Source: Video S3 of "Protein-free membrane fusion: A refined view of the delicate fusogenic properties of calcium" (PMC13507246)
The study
The authors hold clusters of giant unilamellar vesicles (GUVs, cell-sized synthetic lipid vesicles with no proteins) in microfluidic traps, exchange the outside solution for one with calcium, and test by confocal microscopy how calcium concentration, lipid composition and membrane tension affect what neighbouring vesicles do.

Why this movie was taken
It follows one composition, 20:20:60 POPS:POPC:DOPE (negatively charged, rich in the negative-curvature lipid DOPE), exposed to 10 mM CaCl2. Two separately labelled vesicle populations are mixed: green is Atto488-DOPE and magenta is Atto633-DOPE, both membrane dyes, overlaid on grey bright-field. The separate FRET channel is not part of this overlay. Single panel; the rounded blocks along the edges are the PDMS posts forming the trap. The printed clock (hh:mm:ss) runs from 0 to about 54 min; 84 frames, so roughly 39 s apart if evenly spaced. Scale bar 100 µm.

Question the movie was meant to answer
What happens over time to the vesicles' number, size, shape, contacts and membrane colours under calcium?

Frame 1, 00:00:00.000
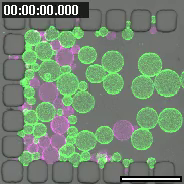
The system is a protein-free model of membrane adhesion and fusion: lipid vesicles caught against PDMS posts while solution flows past. POPS gives each bilayer a negative charge, so neighbouring membranes should repel one another and keep a water layer between them. DOPE, with its small headgroup, favours the strongly curved intermediates of fusion, such as stalks. In other PS-rich membranes, calcium binds the serine headgroups, neutralises charge, strips water and bridges facing bilayers; it can also condense the lipids and raise tension. The experiment asks whether 10 mM calcium carries these vesicles from contact to adhesion, hemifusion (outer leaflets merge), full fusion or rupture.

At clock zero the vesicles still look like separate compartments. Dozens, from roughly 10 to 45 µm across, pack against the posts, with looser groups upstream. Most are near-circular and touch over short arcs, so adhesion is weak, although some small ones are squeezed into gaps between posts. Atto488-DOPE vesicles outnumber Atto633-DOPE ones, and most membranes carry a single dye, so little lipid has been exchanged. Pale rims where the populations meet could be two apposed membranes blurred together or slight early mixing. One large vesicle appears to enclose a smaller one. The frame cannot show whether calcium has arrived.

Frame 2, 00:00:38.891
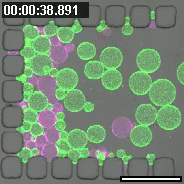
Flow is packing the vesicles more tightly against the posts, but this interval shows no clear fusion or rupture. Inside the pile, membranes flatten along longer shared borders, and several vesicles near the posts have pushed farther into the gaps, which takes deformable bilayers under hydrodynamic load. Compression alone could lengthen these contacts, so they do not yet prove calcium bridging.

Several contacts still look reversible. An Atto488 vesicle has pulled away from its large Atto633 neighbour downstream of the loose group, a small Atto488 vesicle has rolled around a larger one, and one large upstream vesicle has left one neighbour and met another. Here, facing membranes are probably still separated by water, with calcium absent, too dilute or only beginning to act.

Large vesicles keep their sizes and single dyes. Pale rims are more extensive where the two populations meet, as closer apposition or early lipid exchange would produce. Two Atto633 vesicles in the pile now have an indistinct border, but tight overlap could explain that as well as merging.

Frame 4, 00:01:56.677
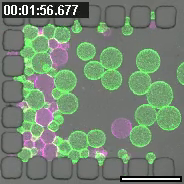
The packed vesicles now adhere strongly, turning the pile into a foam of flattened compartments. Most of this happens in the last 39 s: one Atto633 vesicle goes from nearly round to a sharp hexagon, and its neighbours gain straight faces and corners. Calcium bridging of POPS headgroups probably drives it, because bilayers spread contact when adhesion outweighs the cost of stretching the membrane. The pile also contracts toward the posts, opening breaks between groups, and several tongues in the gaps shorten. Flow alone would push tongues deeper, so adhesion or rising membrane tension fits better, though weaker flow is possible.

Atto488–Atto633 contacts now carry strong, continuous dual-dye signal. Apposed membranes explain much of it, but a few small Atto488 vesicles appear pale along free edges too, hinting that lipids have mixed through hemifusion. Borders between compartments mostly persist, so widespread full fusion is not evident. Loose upstream vesicles stay round, perhaps because calcium reaches them later or their contacts are less compressed.

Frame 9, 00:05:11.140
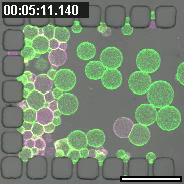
The adhered vesicles now exchange lipid and some burst, mostly without merging their contents. The loose upstream pair, whose Atto488 member also touches the end of the Atto488 chain, is the clearest case: the Atto633 vesicle and its Atto488 neighbour flatten against each other, and over about two minutes both become paler around their free edges, where blurred apposition cannot explain it. The wall between them persists, so hemifusion is the likely route, with dye spreading through joined outer leaflets. Similar dual-dye outlines spread through the pile. Atto488-only contacts cannot report mixing among themselves until a second dye reaches them.

Between 3:14 and 3:53 the large Atto488 vesicle holding a smaller one is lost, leaving a void with a faint disc, perhaps out-of-focus remnant membrane. Two Atto633 vesicles near the lower posts also fade, one early and one by 5:11, and the pile splits there. No neighbour visibly gains their volume, so rupture fits better than fusion; calcium condensation and adhesion probably raised membrane tension.

The ambiguous Atto633 border now resolves into walls, favouring overlap over merging.

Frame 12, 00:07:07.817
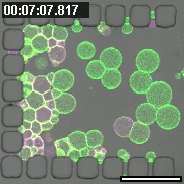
Adhesion now draws the outermost vesicles into the foam while lipid exchange continues, and most compartments stay separate. The two large Atto488 vesicles on the upstream face of the pile settle onto it. Small vesicles beside them turn from round to wedge-shaped, as expected when calcium-bridged contacts spread and squeeze out water. Upstream, the loose pair's Atto488 member spreads a straight wall against the end of the Atto488 chain, linking a dye-mixing pair to vesicles that had met only their own kind. The foam groups also keep pulling apart: a small vesicle beside the void leaves the lower group and stays on the large Atto633 vesicle above, so one adhesion outlasts the other.

That Atto633 vesicle pales around its free rim, and the lower large Atto488 vesicle becomes slightly greyer. Both changes support lipid mixing beyond simple apposition. Walls persist here and in the upstream pair, favouring hemifusion over full fusion.

Small compartments by the posts become harder to separate from bright Atto488 membrane, perhaps through collapse or crowding. An Atto488 vesicle at the upstream field edge disappears between 5:50 and 6:28, leaving smaller vesicles in view; rupture or drift could explain it.

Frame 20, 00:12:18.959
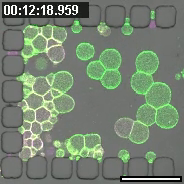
Bursting now breaks up the lower foam, while lipid exchange spreads between the compartments that survive. Between 8:25 and 9:04, the downstream end of the lower group loses its dual-dye compartments and a neighbour wedged at the posts. Small vesicles, fragments and bright membrane clumped on the large Atto488 vesicle remain. This vesicle does not grow, so rupture, probably of over-tensed membranes, fits better than fusion. The two large Atto488 vesicles then settle against a straight shared wall.

In the upper group, two small Atto633 compartments become one wedge between 11:01 and 11:40, as the large Atto633 vesicle below turns pale. Full fusion is possible, but so is loss of one compartment with the other spreading into its place.

Elsewhere, even a wall between two Atto633 vesicles gains Atto488-DOPE. Dye probably enters through hemifused contacts nearby and diffuses along outer leaflets. The chain vesicle adhered to the loose pair likewise takes up a little Atto633-DOPE, so lipid now passes through a second contact in series. The loose Atto488 vesicles also flatten along longer contacts, so strong adhesion does not need packing against the posts.

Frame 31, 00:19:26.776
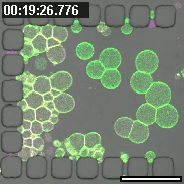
Lipid exchange now nears balance within mixed groups and reaches vesicles beyond them, while small compartments still disappear singly. In the loose pair, the Atto633 vesicle gains Atto488-DOPE and its partner pales until their rims nearly match, yet the wall between them stays. Atto633-DOPE also spreads faintly along the adhered Atto488 chain, strongest next to the pair and weakest at the far end, while the detached trio gains almost none. Lipid therefore probably passes through successive contacts, not through the solution, and the chain's Atto488-only walls are lipid-connected too.

In the main foam, the two large outer Atto488 vesicles grow paler, and in the lower foam the last strongly Atto633 rims fade toward dual-dye. Gradual change across persistent walls still favours hemifusion; because it leaves inner leaflets separate, some dye difference should remain. An overlay cannot measure that remainder, so small transient pores are not excluded.

Between 18:08 and 18:47 the wedge-shaped vesicle beside the upper large Atto488 vesicle vanishes, and its neighbours zip together along one direct wall. Its volume is too small to tell rupture from fusion. A vesicle held at a lower post collapses into a bright clump between 16:51 and 18:08, with no neighbour to receive its contents, so rupture is likely. Large compartments otherwise hold their sizes.

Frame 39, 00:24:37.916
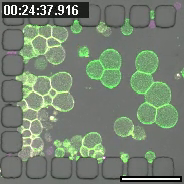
Rupture returns and now takes large vesicles, including one touching no neighbour. In the main foam, a large hexagonal compartment loses its walls between 20:05 and 21:23, leaving a dim disc, and small vesicles beside it collapse to a bright speck. The left large Atto488 vesicle of the lower foam follows by 22:41. By 23:59 the solitary Atto488 vesicle and the Atto488 member of the hemifused-looking pair have shrunk into membrane clumps. That member had been adhered both to its partner and to the chain; the partner rounds up without growing and the chain vesicle keeps its size, so neither took in its contents.

The solitary vesicle shows that contact with another vesicle is not required for collapse, although adhesion to the chamber surface is not excluded. Calcium condensing PS-rich lipid could raise tension in a single bilayer, and osmotic stress is also possible. Adhesion may still add tension elsewhere.

Losses also reorganise contacts: the two large outer vesicles of the main foam meet along a new straight wall by 22:41, enclosing a small compartment behind them. The wall persists, so this is adhesion, not full fusion. The loose Atto488 trio and chain stay intact, so failure is staggered.

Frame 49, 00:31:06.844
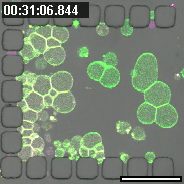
Two vesicles now fuse fully, the clearest such event so far, while rupture continues around them. Between 24:37 and 25:55 the end pair of the loose Atto488 chain loses its dividing wall and becomes one elongated compartment with roughly the volume of both. The bright patch at the old junction is probably wall membrane swept aside as a pore widened. The product stays elongated for five minutes, perhaps because two merged vesicles carry more membrane than one sphere needs, and adhesion to the next vesicle pulls on it. Its neighbours' walls persist, so fusion remains rare. At the upper posts two small dual-dye vesicles also become one round vesicle by 25:16, by fusion or by one spreading into the other's place.

Elsewhere contents are lost. One trio member collapses between 26:34 and 27:52, leaving thick membrane draped over two partners that swing together without enlarging. The surviving member of the pair and a vesicle at the upper posts crumple by 29:10. A walled compartment in the post-side foam also becomes a dim disc. Adhered vesicles can therefore meet either outcome, but here mostly rupture.

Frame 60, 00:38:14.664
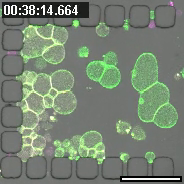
Full fusion now becomes the dominant change, joining compartments that had long been adhered. In the loose Atto488 chain, the wall between the middle vesicle and one end vesicle disappears between 35:39 and 36:56. The product fills both former territories, so contents were probably retained, and a bright patch again marks the old junction, as if wall membrane had been swept aside.

In the upper group, the polygonal compartment loses its post-side wall by 33:42, then opens into the small wedge between 35:39 and 36:56. The wedge's space first remains part of the enlarged compartment, favouring fusion over collapse; its tip then retracts and the flanking vesicles adhere. For the post-side step, collapse with spreading remains possible, as it does for two small compartments below the main foam that become one by 38:14.

These walls were probably hemifused or tightly adhered until tension opened a pore. One Atto488 vesicle at the upper posts collapses by 32:24, but large-vesicle rupture pauses, so the earlier "mostly rupture" balance does not hold here.

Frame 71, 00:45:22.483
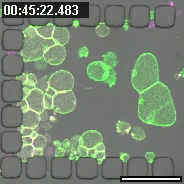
Rupture of large vesicles resumes, and the loose Atto488 chain completes another full fusion, so both outcomes continue late in the exposure. Between 42:46 and 44:04 the chain's middle and end compartments join. The cleft between them straightens into one smooth outline spanning both former volumes, as tension would do once a pore widens, and contents were probably retained. A faint band and clump still mark the old wall at 45:22, perhaps wall membrane left above or below the focal plane. This supports the earlier reading of junction patches as displaced wall membrane. The next wall holds, so adhered contacts fail one at a time.

Contents are lost elsewhere. Between 38:53 and 39:32 a large compartment behind the main foam's outer vesicles loses its walls and becomes a dim disc, and its neighbours round up into the freed space. One of the trio's two intact vesicles then collapses between 40:11 and 40:50, draping thick membrane over its partner, which does not enlarge.

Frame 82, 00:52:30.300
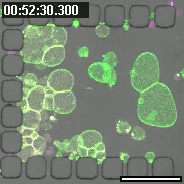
Full fusion again dominates, and it now reaches the mixed-dye upper group, where three compartments become one. The large post-side compartment opens into its neighbour between 45:22 and 46:40, then into the outer vesicle between 49:54 and 51:12. The joint outline still spans all three former territories, so contents were probably retained, and faint mottled membrane marks the lost walls. Their long-shared dyes suggest these contacts were hemifused before pores opened. The remaining vesicle keeps its wall, which lengthens and bows as the contact readjusts.

In the loose Atto488 chain, the old-wall band fades to a clump and the fused compartment rounds, as tension would do while leftover wall membrane retracts. The trio's survivor is drawn out toward its draped remnants, probably by spreading adhesion. In the lower post-side foam, a small compartment disappears as its neighbour expands into its place, by either fusion or collapse. No large vesicle clearly ruptures, so rupture again comes in bouts.

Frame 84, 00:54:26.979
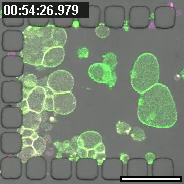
The surviving contacts hold through the last two minutes, with no clear fusion or rupture, so the late events are separated by quiet spells. The compartment joining the main foam to the lower post group keeps its bright walls above and below and its free rim. A burst compartment loses these within one or two frames and leaves a rimless disc, as the earlier losses did.

The merged upper group is likewise still bounded. Its free rim, where no neighbour adds membrane, is about twice as bright as its interior, close to that of intact vesicles, and the edge bows outward as a closed compartment under tension would. That favours full fusion over burst membrane flattened on the glass. The mottled interior is probably leftover wall membrane above or below the focal plane, and the angular outline follows the posts and the one neighbour still walled off. Contents carry no label, so their retention remains an inference.

The chain's last wall also persists. After 54 minutes, calcium exposure leaves fewer vesicles, broad adhesions and shared dyes, with hemifusion the likely route, while fusion and rupture have occurred one contact or vesicle at a time.

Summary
Under calcium, a loose crowd of protein-free vesicles becomes a set of adhered, lipid-sharing compartments, which are then lost or joined one at a time. At 0:00, packed vesicles are mostly round and single-dyed. By 1:57 they have straight shared walls, probably because calcium bridges POPS headgroups, although flow also compresses the pile. By 5:11 both dyes appear on free rims while walls persist, so hemifusion is the likely route. By 19:27 the colours in mixed groups nearly match. The detached trio, with only Atto488 neighbours, stays Atto488-bright. The Atto488 chain, walled against the loose pair from about 7 min, slowly takes up a little Atto633-DOPE, most in the vesicle next to the pair. Lipid exchange therefore depends on contact and can pass through several contacts in series.

Rupture comes in bouts, notably at about 3–9, 20–29 and 39–41 min. The clearest full fusions are in the loose Atto488 chain, at about 25, 36 and 43 min. Late merging in the upper group (33–51 min) is probably fusion too, because the joint compartment keeps a free rim as distinct as that of intact vesicles, unlike the rimless discs left by rupture. At 54:27 several adhered walls still hold, so adhesion and lipid exchange do not lead inevitably to fusion.

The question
The movie answers partly. It shows vesicle number falling: of eleven loose upstream vesicles intact at 5:11, five collapse and three fusions reduce the other six to three compartments by 54:27. Fusion enlarges compartments (38:14, 54:27), while rupture leaves clumps or dim discs (5:11, 38:14). Shapes go from round to polygonal, and contacts become broad walls (0:00 to 19:27). Atto488–Atto633 groups become dual-dyed by 19:27. The frames cannot prove hemifusion, count every small vesicle or, without a contents dye, prove that merged compartments kept their contents. Calcium's role is inferred, because its arrival is not visible and no calcium-free control is shown.

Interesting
First, the Atto633 and Atto488 rims in the loose pair nearly match by 19:27 across an intact wall. If both leaflets carried dye, pure hemifusion should leave an inner-leaflet difference. Transient pores or lipid flip-flop could contribute, or bleaching could mask it. Confidence is low; leaflet-selective quenching plus a contents dye would test this.

Second, Atto633-DOPE creeps along the chain within about 20 min, fading with distance from the pair, while the detached trio gains almost none. The signal is small but graded, so the chain's walls were probably hemifused before any of them opened. By contrast, an Atto633 plug and an Atto488 vesicle in one upper gap stay distinctly coloured from 0:00 to 54:27; they may not touch, or calcium may reach them poorly. FRAP across chain walls and a calcium-sensitive dye would help.

Third, the chain's first fusion product rounds only slowly, from about 1.6 times as long as wide at 25 min to about 1.35 at 54:27. Excess membrane area, adhesion to its neighbour or confinement by the chamber could slow it. In other giant vesicles, tension hinders lipid mixing but is held to favour later pore expansion (PMC7615193), so tension could matter differently at each step. The shape change is clear, the mechanism uncertain; z-stacks, a tension-sensitive probe and calcium chelation could separate these.

